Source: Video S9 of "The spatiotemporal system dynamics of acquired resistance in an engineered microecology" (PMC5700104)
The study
The authors engineer two non-motile E. coli strains and follow them on agar plates. The killer constantly secretes the diffusible signal AHL; the prey carries a circuit in which AHL bound to LuxR switches on a lysis protein. Arabinose and IPTG induce LuxR.

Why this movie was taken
Prey colonies from earlier killer plates were re-tested against fresh killer. From the text (Videos S9–S11), this should be a prey isolate classed as AHL-sensitive (Prey S1 or S2), spread over a rich LB plate with killer dotted at the centre. Which isolate, and whether arabinose and IPTG are present, is not stated in the material available. One whole dish (standard plates 8.5 cm), imaged by flatbed photo scanner at 37 °C, one frame per hour, 0–100 hr (printed clock). These are ordinary colour scans, not fluorescence. In some of the paper's videos an added red overlay marks the rate of brightness change; whether it is used here is not stated. No scale bar.

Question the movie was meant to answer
How does this previously exposed prey grow over time and across the plate when killer is at the centre, and does it behave like the original prey?

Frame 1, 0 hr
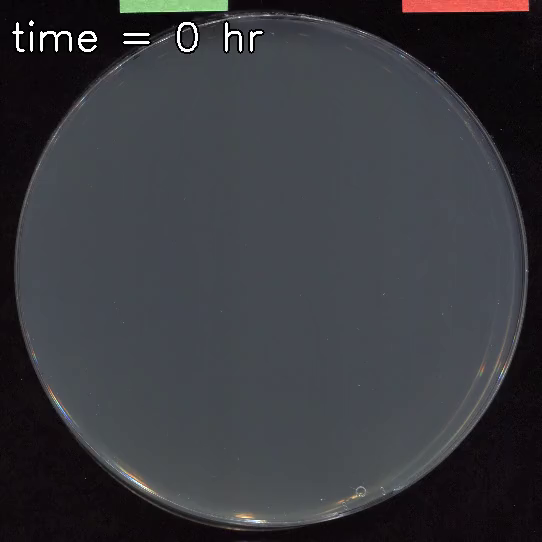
At 0 hr the plate carries two populations too sparse to see: non-motile prey *E. coli* spread across rich agar and a spot of killer at the centre. The agar is uniformly clear, with neither a lawn nor a central colony. Contrast here comes from cells scattering light, so clear agar means low biomass, not absence of bacteria, and gives no measure of viability or AHL.

Because neither strain swims, each prey cell should found a colony where it landed, while the killer acts at a distance through AHL. AHL diffuses through agar and enters prey cells, where it binds LuxR and switches on the lysis protein, which breaks the cell open. Small molecules of this kind typically take around half a day to spread a centimetre and days to cross a dish, so prey far from the killer may grow dense before much signal arrives. The outcome is therefore a race between prey growth and AHL, set also by LuxR level, which depends on inducers whose presence here is not stated.

The test is whether these descendants of killer-exposed prey, probably an AHL-sensitive isolate, still lyse. Retained sensitivity predicts suppressed or delayed growth around the centre; heritable resistance predicts growth close to the killer. Nutrient competition could also thin nearby prey.

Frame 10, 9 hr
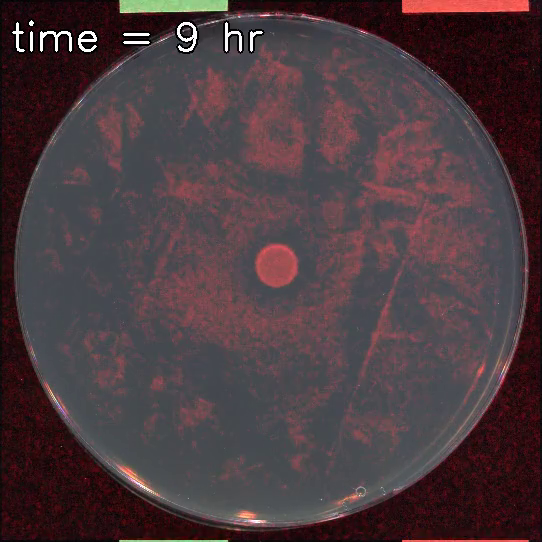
Both populations have become detectable, the killer first. Its central spot registers by 6 hr and is an almost uniform disc, roughly 7 mm wide, by 8–9 hr, probably because it was deposited as a dense drop needing few doublings. The prey follows at about 8 hr and spreads by 9 hr in blotches and streaks across much of the plate, most likely inherited from uneven plating of non-motile cells. The added rate overlay is in use here, so its signal marks how fast brightness is changing, presumably growth at this stage, rather than biomass; weak areas may simply lag.

Prey are already brightening within a few millimetres of the killer, except for a narrow collar about 2 mm wide. AHL could cross that distance within hours, so early LuxR-triggered lysis could explain the collar, but so could nutrient depletion by the killer or locally sparse prey. No established prey has visibly cleared, so sensitivity remains untested.

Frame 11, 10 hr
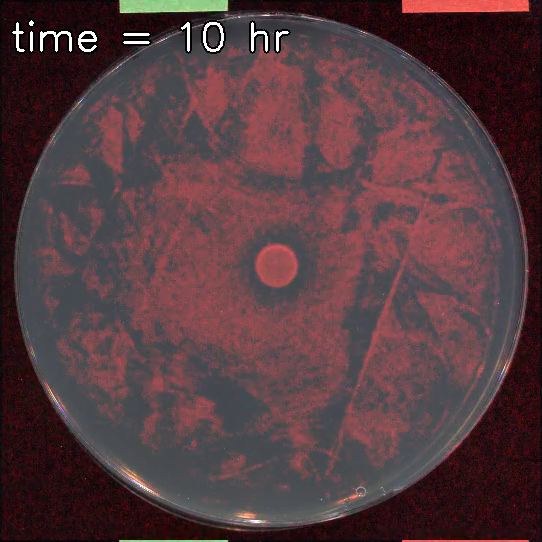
The prey are now in rapid growth across most of the dish: within one hour the growth-rate signal fills many of the gaps between the first blotches, and patches already growing become more continuous. On rich medium at 37 °C, *E. coli* can double every 20–30 minutes, so areas seeded a few-fold more thinly would become detectable about an hour later. The remaining angular, sharp-edged gaps far from the killer therefore probably reflect uneven plating rather than AHL.

The collar around the killer behaves differently. As prey signal fills in around it, the collar persists and now appears as a nearly circular ring about 2–3 mm wide with a graded outer edge. That symmetry makes chance sparse seeding less likely and points to something centred on the killer, either AHL-triggered lysis or nutrient depletion. Prey beyond it are still brightening, so any inhibition remains short-range. The killer disc itself has not visibly widened, as expected for non-motile cells.

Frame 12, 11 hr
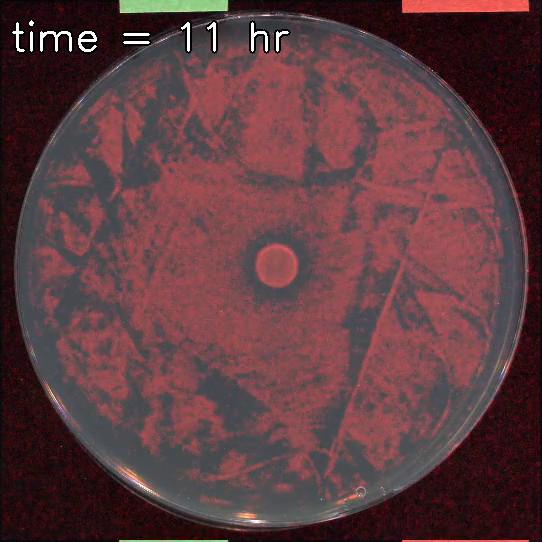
The prey lawn is still in rapid growth and closing up. The growth-rate signal becomes more continuous across the dish and fills many fine gaps, including thinly covered ground toward the margin. The largest angular gaps barely shrink, although an hour allows perhaps two or three doublings. My earlier few-fold estimate is therefore too small for these areas, which were probably seeded far more sparsely or missed altogether. Non-motile prey can fill them only by local colony growth.

The killer disc keeps its width, and its rim now shows more strongly than its interior because edge cells are brightening faster. The interior is not slowing, however: it brightens at least as quickly as it did an hour or two ago, so crowding has not yet checked the central cells.

The collar persists without visibly widening. Its prey gain a little brightness but lag the lawn, so they are growing thinly rather than being absent. Continued growth at the killer's rim suggests that nutrients there are not exhausted, which slightly favours AHL-triggered lysis, though competition remains possible. Prey just beyond it are still growing, and no established lawn has cleared.

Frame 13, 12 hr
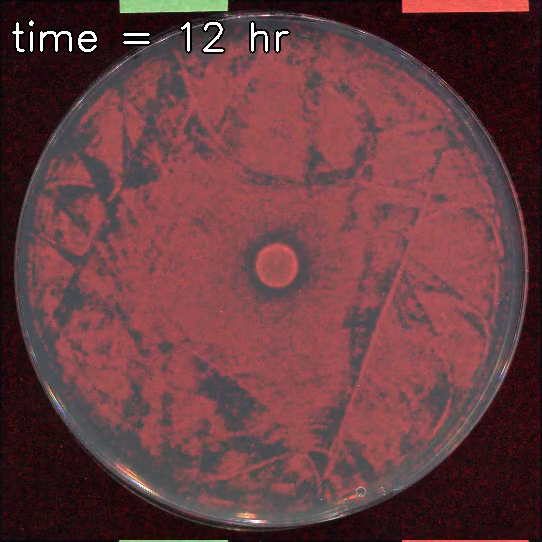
The prey lawn is still in rapid growth, and the late-starting areas are now catching up. The growth-rate signal spreads into thin ground near the margin and breaks up several larger gaps, including the one between the killer and the long straight streak. Signal appears across several millimetres in one hour, whereas *E. coli* colony edges typically advance well under a millimetre per hour. Sparse prey already in place must therefore be multiplying to detectable density, which corrects my earlier suggestion that these areas might have been missed altogether.

The collar persists against this filling, though its faint outer fringe may have filled slightly. Whatever restrains growth beside the killer is not advancing. AHL has probably spread about a centimetre by now, yet prey only a few millimetres away keep growing. Its concentration there may be below the lysis threshold, the response may be delayed, or these prey may respond weakly. The killer keeps its width and brighter rim. No lawn has cleared, so sensitivity remains unresolved.

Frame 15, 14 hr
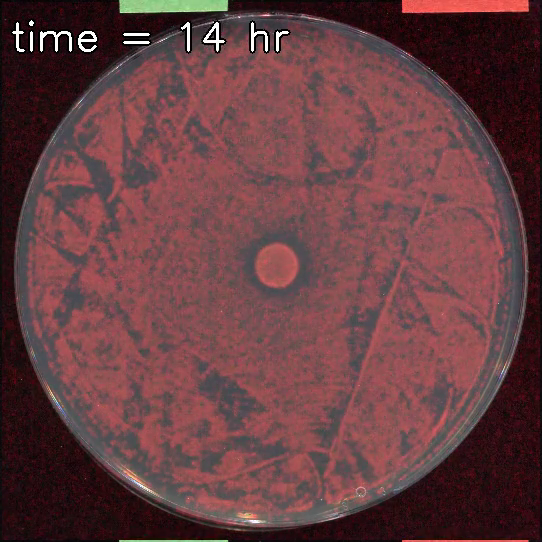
The prey lawn is just beginning to slow while late-starting prey keep growing. The previously even growth-rate signal turns mottled, first faintly around the killer and in the large patch toward the margin at 13 hr, then across most of the dish by 14 hr. The change in underlying brightening is small, so this is the start of a slowdown, probably as patches that filled early draw down nutrients or oxygen. Meanwhile, signal extends into sparse ground at the margin, where prey face less competition. A weakening rate means slower brightening, not loss of cells.

Because the slowing also appears centimetres from the killer, crowding explains it better than AHL alone, although AHL could contribute close to the centre. The collar has not clearly advanced, and prey within it and just outside it still brighten, so AHL-triggered lysis of established lawn remains undemonstrated.

The killer barely widens, as expected for non-motile cells, but both its rim and its interior keep brightening. Its continued activity suggests that AHL supply is persisting.

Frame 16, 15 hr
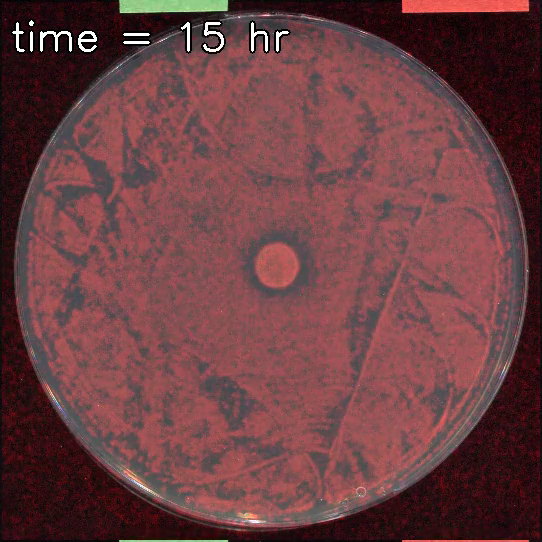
The prey lawn is still gaining biomass over most of the plate, but a little more slowly than an hour or two ago. The growth-rate signal looks more even around the killer than at 14 hr; signal also strengthens on the bare backdrop outside the dish in this scan, so that evenness is no sign that growth has picked up. Underlying brightening continues to ease gently. Slowing is patchy: some lawn near the upper end of the long straight streak has lost signal, possibly through local nutrient depletion, while the sparse gaps elsewhere largely persist.

Prey within about a centimetre of the killer show no ring of loss, although AHL has probably reached them. They are still brightening, so any lysis there is being outpaced by division or has not begun. The collar holds its position.

The killer's interior now differs less from its rim because its central cells are still brightening strongly while edge cells slow. It is still growing and presumably still secreting AHL.

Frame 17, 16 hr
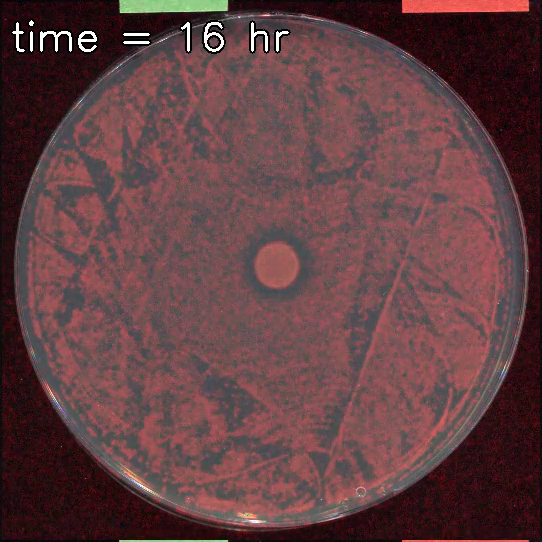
The prey lawn is slowing further, most clearly over the broad central area and in the ground above it toward the margin. There the growth-rate signal thins and becomes mottled, while prey nearer the edge and along the long straight streak keep more of theirs. Underlying brightening has now fallen by about a quarter since its peak near 11 hr. The affected lawn includes areas centimetres from the killer, so crowding and nutrient or oxygen depletion remain the likeliest causes, with AHL a possible contributor near the centre.

The collar looks more complete because the slow prey at its inner fringe no longer register as growing. They have not dimmed, and they now hold about half the brightness of the surrounding lawn. That fits AHL pushing lysis toward balance with division, but competition with the killer could do the same.

The killer's own signal also dims at nearly constant width, as its brightening slows; AHL secretion need not fall with it.

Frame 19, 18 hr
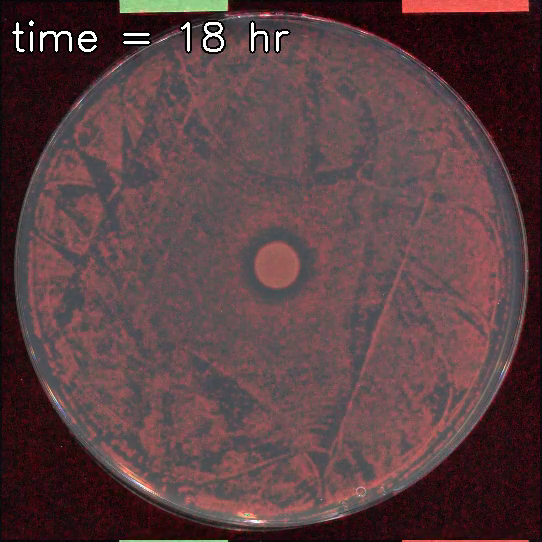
Slowing now deepens across much of the prey lawn, modestly by 17 hr and clearly by 18 hr. The growth-rate signal thins most in the patch between the killer and the upper margin and in lawn to the killer's left, while the right-hand lawn and marginal patches retain more. This patchwork again suggests crowding and depletion, since it follows neither distance from the killer nor AHL's expected spread.

The collar stands out more sharply and its quiet zone is roughly half a millimetre wider than at 16 hr, but its prey have not dimmed. They hold a nearly steady, thin density while the surrounding lawn goes on brightening, so the contrast grows from outside. Nothing advances into established lawn. Near-zero net gain in the inner collar could mean lysis balancing division, or arrested cells.

Prey just beyond the collar brighten more than much of the lawn farther out. Nutrient competition from the killer should slow those neighbours first, so this modestly favours AHL-triggered lysis for the collar, although later-starting prey could look similar. The killer keeps its width and continues brightening.

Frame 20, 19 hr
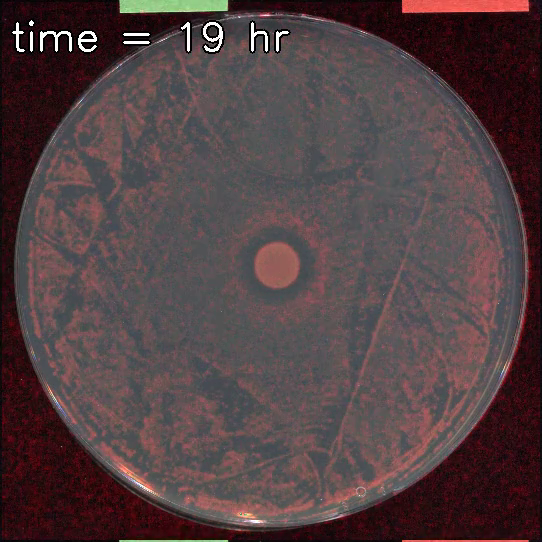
Most of the prey lawn is now slowing toward stationary phase together. In one hour the growth-rate signal fades across the middle of the dish, the ground above it, and much of the right-hand lawn that had held out at 18 hr. The lawn still brightens, at a bit under half its peak rate, so the abrupt fade means growth falling below what the overlay can show, not a sudden stop. Prey 3-4 cm from the killer slow as much as nearer ones, so nutrient or oxygen depletion in dense lawn remains the best explanation.

This fading exposes a ring of prey, some 3-4 mm wide, still brightening just outside the collar. Killer competition should have slowed these prey first, so the ring weakens nutrient depletion as the cause of the collar. These prey probably have food to spare: the collar holds few consumers, its agar can supply them by diffusion, and partial AHL-triggered lysis may have kept them thin. Marginal prey beside sparsely occupied agar also keep growing, as this would predict.

The collar does not clearly widen this hour, no established lawn clears, and the killer keeps brightening.

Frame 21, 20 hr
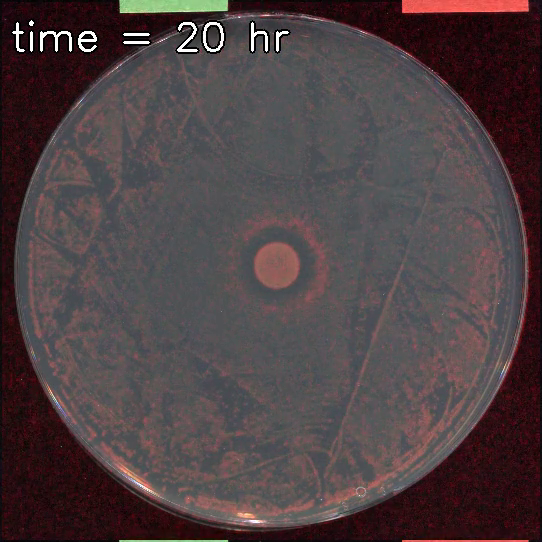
The prey lawn is now settling into stationary phase out to its margins. Between 19 and 20 hr the growth-rate signal fades further in the middle of the dish and drops sharply in outer lawn that was still growing, especially at lower left. The lawn shows no darkening, so these prey are slowing rather than disappearing. What growth remains is mainly along the margin, the long streak and the borders of sparse gaps, where cells can draw on agar with few competitors, which supports nutrient depletion as the main brake.

The ring outside the collar follows the same rule and now stands out as the most active prey in the central lawn, though patchily and more strongly on the killer's right. The collar holds its position and the killer keeps brightening.

If lysis here depends on active growth, as with many lysis proteins, stationary prey may tolerate arriving AHL. Lack of clearing farther out would then not prove heritable resistance.

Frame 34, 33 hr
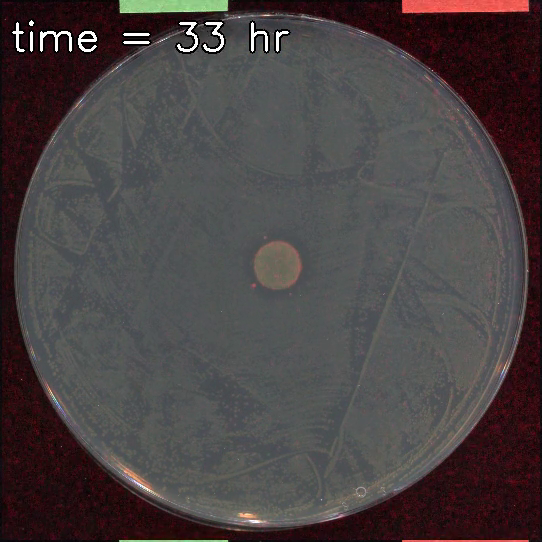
The prey lawn has all but entered stationary phase, brightening at only about a tenth of its peak rate. The ring outside the collar stays active longest in the central lawn: it is strong at 22 hr, fades by 24 hr and is almost gone by 26 hr, as the last marginal prey also slow. No established lawn clears, so whatever AHL has arrived is not visibly lysing these dense, slow cells. The collar is now a narrower, softer shadow, because prey at its outer edge filled in before stopping; its inner prey have held less than half the lawn's brightness since about 16-18 hr.

The killer's interior falls quiet in the rate overlay by about 29 hr but still brightens slowly, while its rim keeps creeping outward.

From about 29-30 hr, small isolated colonies begin growing roughly 1 mm from that rim, and three can be made out by 33 hr. They show that usable nutrients remain there, which favours AHL-triggered lysis over starvation as the cause of the collar. Their lateness suggests rare resistant prey escaping among sensitive cells, although displaced killer cells or delayed, unmutated survivors remain possible.

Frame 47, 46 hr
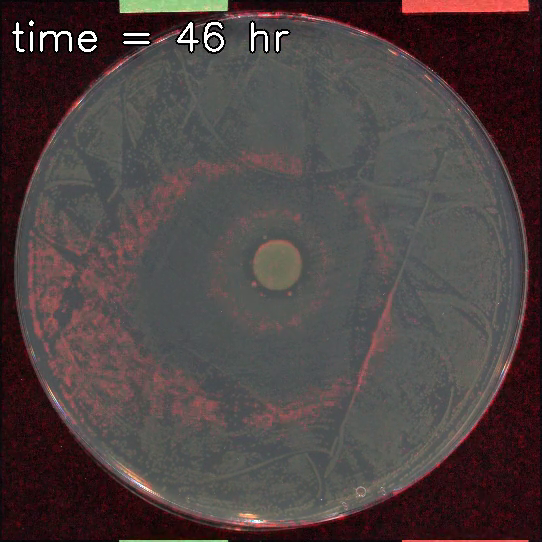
The established prey lawn now dims in a way that looks like lysis. Lawn about 8-12 mm from the killer begins to darken at about 34-36 hr, and from 37 hr a front of rapid change spreads outward, near 17 mm at 40 hr and advancing about 2 mm per hour on the killer's left. Prey it crosses there lose about a fifth of their accumulated brightness, but those nearest the killer only about a tenth. The overlay therefore marks loss here, whereas earlier it marked growth. Stationary prey are evidently not safe.

AHL spreading from the killer can explain the centring, but diffusion alone explains the front poorly. Prey at the left margin start dimming by 44 hr, before the front arrives, while the right-hand lawn beyond the long streak still brightens slightly. Local cell state, or starvation-linked autolysis, probably helps set the timing; prey spread alone in the paper's Video S5 develop a similar front later, from about 65 hr, so AHL may hasten a collapse that can start without a killer.

A slower second ring moves from roughly 8 to 10 mm and is a gain: the lawn inside it becomes lighter, probably survivors regrowing on nutrients from lysed neighbours. Small colonies beside the killer enlarge, with about four now distinct.

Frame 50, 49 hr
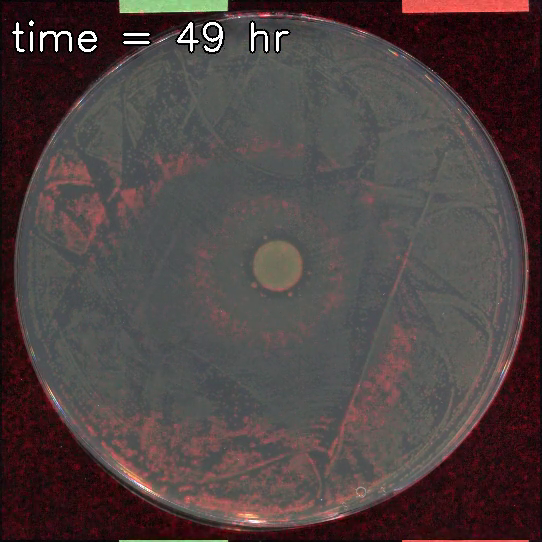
The change I read as delayed lysis now runs through the left and lower lawn patch by patch. Prey at the left margin, active at 46 hr, are almost quiet by 49 hr, while activity has shifted to the upper-left patch, the lower margin and prey beyond the long streak. Above the killer it has moved only 2-3 mm. AHL could cross a threshold rapidly where its gradient is shallow, but this sideways, patch-bounded spread suggests that cell density, age or starvation also sets when prey respond.

Lawn left behind on the left is duller but keeps its texture, so prey are probably only partly lysing, with unlysed cells or debris remaining. Starvation-linked autolysis is still possible. Much of the upper and right-hand lawn remains quiet.

The inner ring advances from about 9-10 to 11-12 mm, and the slightly lighter lawn behind it expands. That fits survivor regrowth better than a second wave of loss. Roughly five small colonies now border the killer, consistent with local escape, though their identity is unproven.

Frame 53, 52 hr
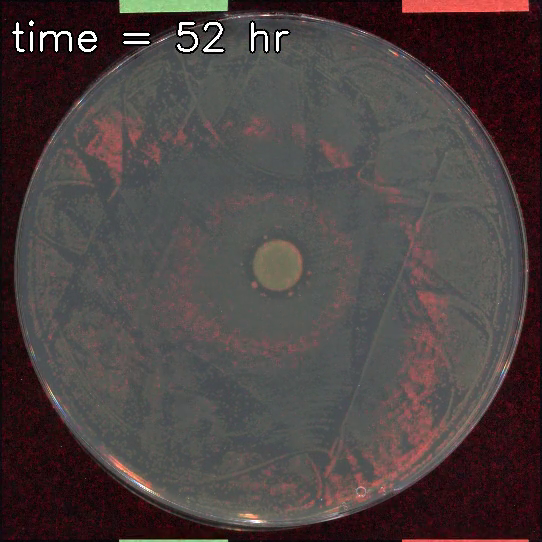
The outer wave of probable lysis keeps crossing the established prey lawn, now chiefly on the right. Beyond the long streak, the change moves from about 25 to 31 mm from the killer, roughly 2 mm per hour, leaving quiet, duller lawn behind. Above the killer it gains only about 3 mm. At upper left it passes into the neighbouring patch at almost the same distance from the killer, so local density or starvation still seems to shape timing alongside any AHL trigger.

The inner ring becomes lopsided, staying near 11-12 mm above the killer but broadening to about 16 mm on the left, with weak scattered activity farther out at lower left. These prey were among the first crossed by the outer wave, so recovery probably starts earliest where lysis began earliest. The enclosed lawn stays lighter, supporting regrowth of survivors on released nutrients. Whether they are mutants or merely tolerant is unknown. The small colonies beside the killer persist.

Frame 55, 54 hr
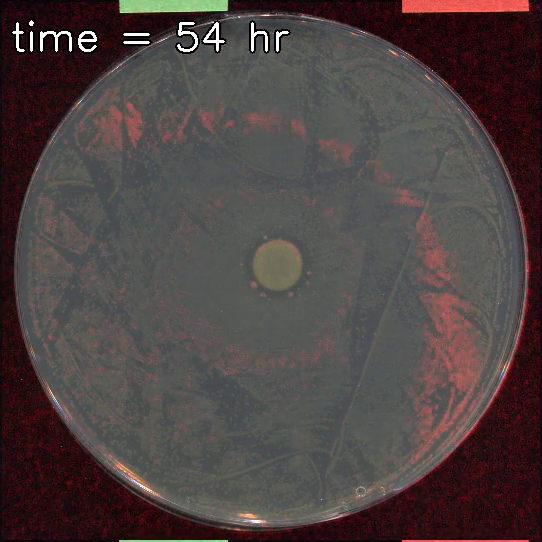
The probable lysis now sweeps the last dense prey on the lower right and dies out along the lower margin. Beyond the long streak, the leading edge of change advances from about 30 to 36 mm from the killer, while the trailing edge gains only about 2 mm, so a whole patch is dimming almost together. A shallow AHL gradient near the dish wall could cause this, as could a shared cell age or starvation state. Above the killer the front gains only about 1 mm, still near 24 mm, and at upper right it is at a similar distance, with the lawn beyond it still at full brightness. Distance from the killer therefore does not set the timing alone.

The inner ring weakens and breaks up while moving outward, from about 13–14 to 16 mm below the killer. Its lawn and the lower-left ground continue to brighten, so prey that survived the first wave are probably regrowing. Weak activity returns at the left margin, where prey responded early, and that lawn is brightening too, so it is recovery rather than further loss. The small colonies persist beside the killer.

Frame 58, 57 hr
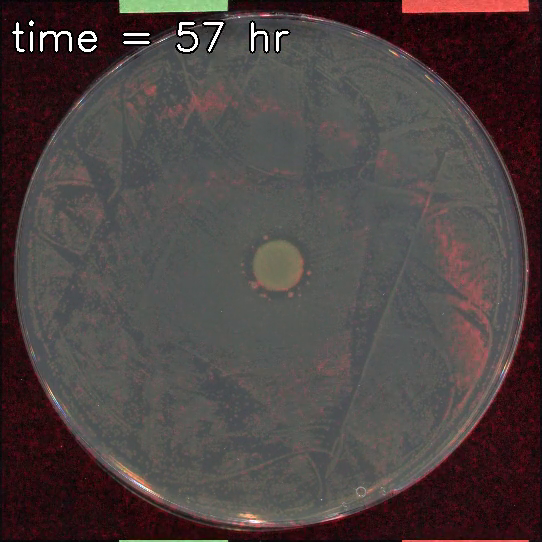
The outer wave of probable lysis is finishing on the lower right, where few unaffected prey remain. Its leading edge, about 37 mm from the killer, barely moves as it nears the margin, while its trailing edge advances from about 27 to 31 mm, so the active band narrows and its lower tail goes quiet. Above the killer the front weakens but still gains 2-3 mm, and at upper right it has reached about 25 mm. It leaves the strongly active upper-left patch and persists in the neighbouring lawn, again suggesting that local prey state sets timing alongside AHL. Only the outer upper-right lawn has still not clearly dimmed.

The inner ring fades into scattered patches below the killer but moves from about 12 to 15-16 mm above it, and the lawn it crosses gets lighter. Left-hand and lower-left prey also keep brightening, so survivors are regrowing across much of the ground that collapsed first.

The killer's rim and small neighbouring colonies remain active, and the lower-left colony now nearly touches the killer. Nutrients released by lysed prey could sustain both.

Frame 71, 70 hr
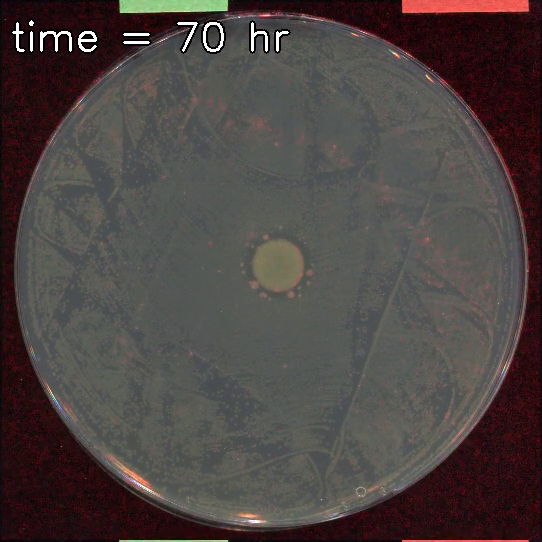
Probable lysis finishes in the right-hand prey, a weaker wave of recovery follows through the same ground, and the outer upper-right lawn only now begins to fail. Beyond the long streak, the first wave moves from about 30 to 34 mm from the killer by 61 hr and is nearly gone by 64 hr. The front above the killer reaches about 30 mm by 62 hr. Farther out, prey along the upper and upper-right margin then dim too slowly for the overlay to show, losing about a tenth of their accumulated brightness by 70 hr.

Scattered activity follows at lower right during 64–68 hr and fades by 70 hr, while above the killer the inner ring moves from about 15 to 20-24 mm. Lawn brightens as this second wave passes, roughly 11-15 hours after the first on the right and lower right. By 70 hr the left margin is brighter than before its collapse. Survivors are therefore regrowing, probably on nutrients from lysed neighbours.

The killer widens by only about 0.2 mm. About a dozen small colonies now border it, some newly visible above, so growth there continues despite presumably high AHL. That fits resistant escape, but their identity is untested.

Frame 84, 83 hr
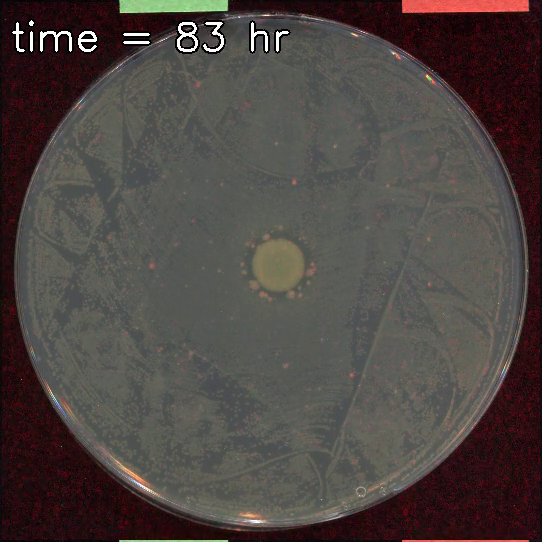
Survivor regrowth crosses most of the remaining prey lawn while the last upper-right margin is still collapsing. The weak second wave intensifies beyond the long streak at 72–74 hr, then shifts into the upper-right lawn, reaching about 25 mm from the killer by 79–81 hr, and is much weaker by 83 hr. Above the killer it moves toward the margin and fades by about 79 hr. The right-hand lawn is lighter after it passes, and beyond the streak exceeds its brightness before the collapse, so this is recovery. Its path retraces ground that lysed late, so local release of nutrients probably sets its timing.

Probable loss has not ended. Prey along the upper and upper-right margin, farthest behind the front, keep dimming slowly and have now lost roughly a quarter of their peak brightness. This gradual fading could be late AHL-triggered lysis or starvation-linked autolysis.

Discrete points of growth also persist and strengthen within the lawn, including about 14 mm above and 21 mm left of the killer. These may be resistant clones outgrowing weaker survivors. Colonies beside the killer enlarge and begin merging, especially on its right, while the killer's rim slows with little widening. Mutation remains untested.

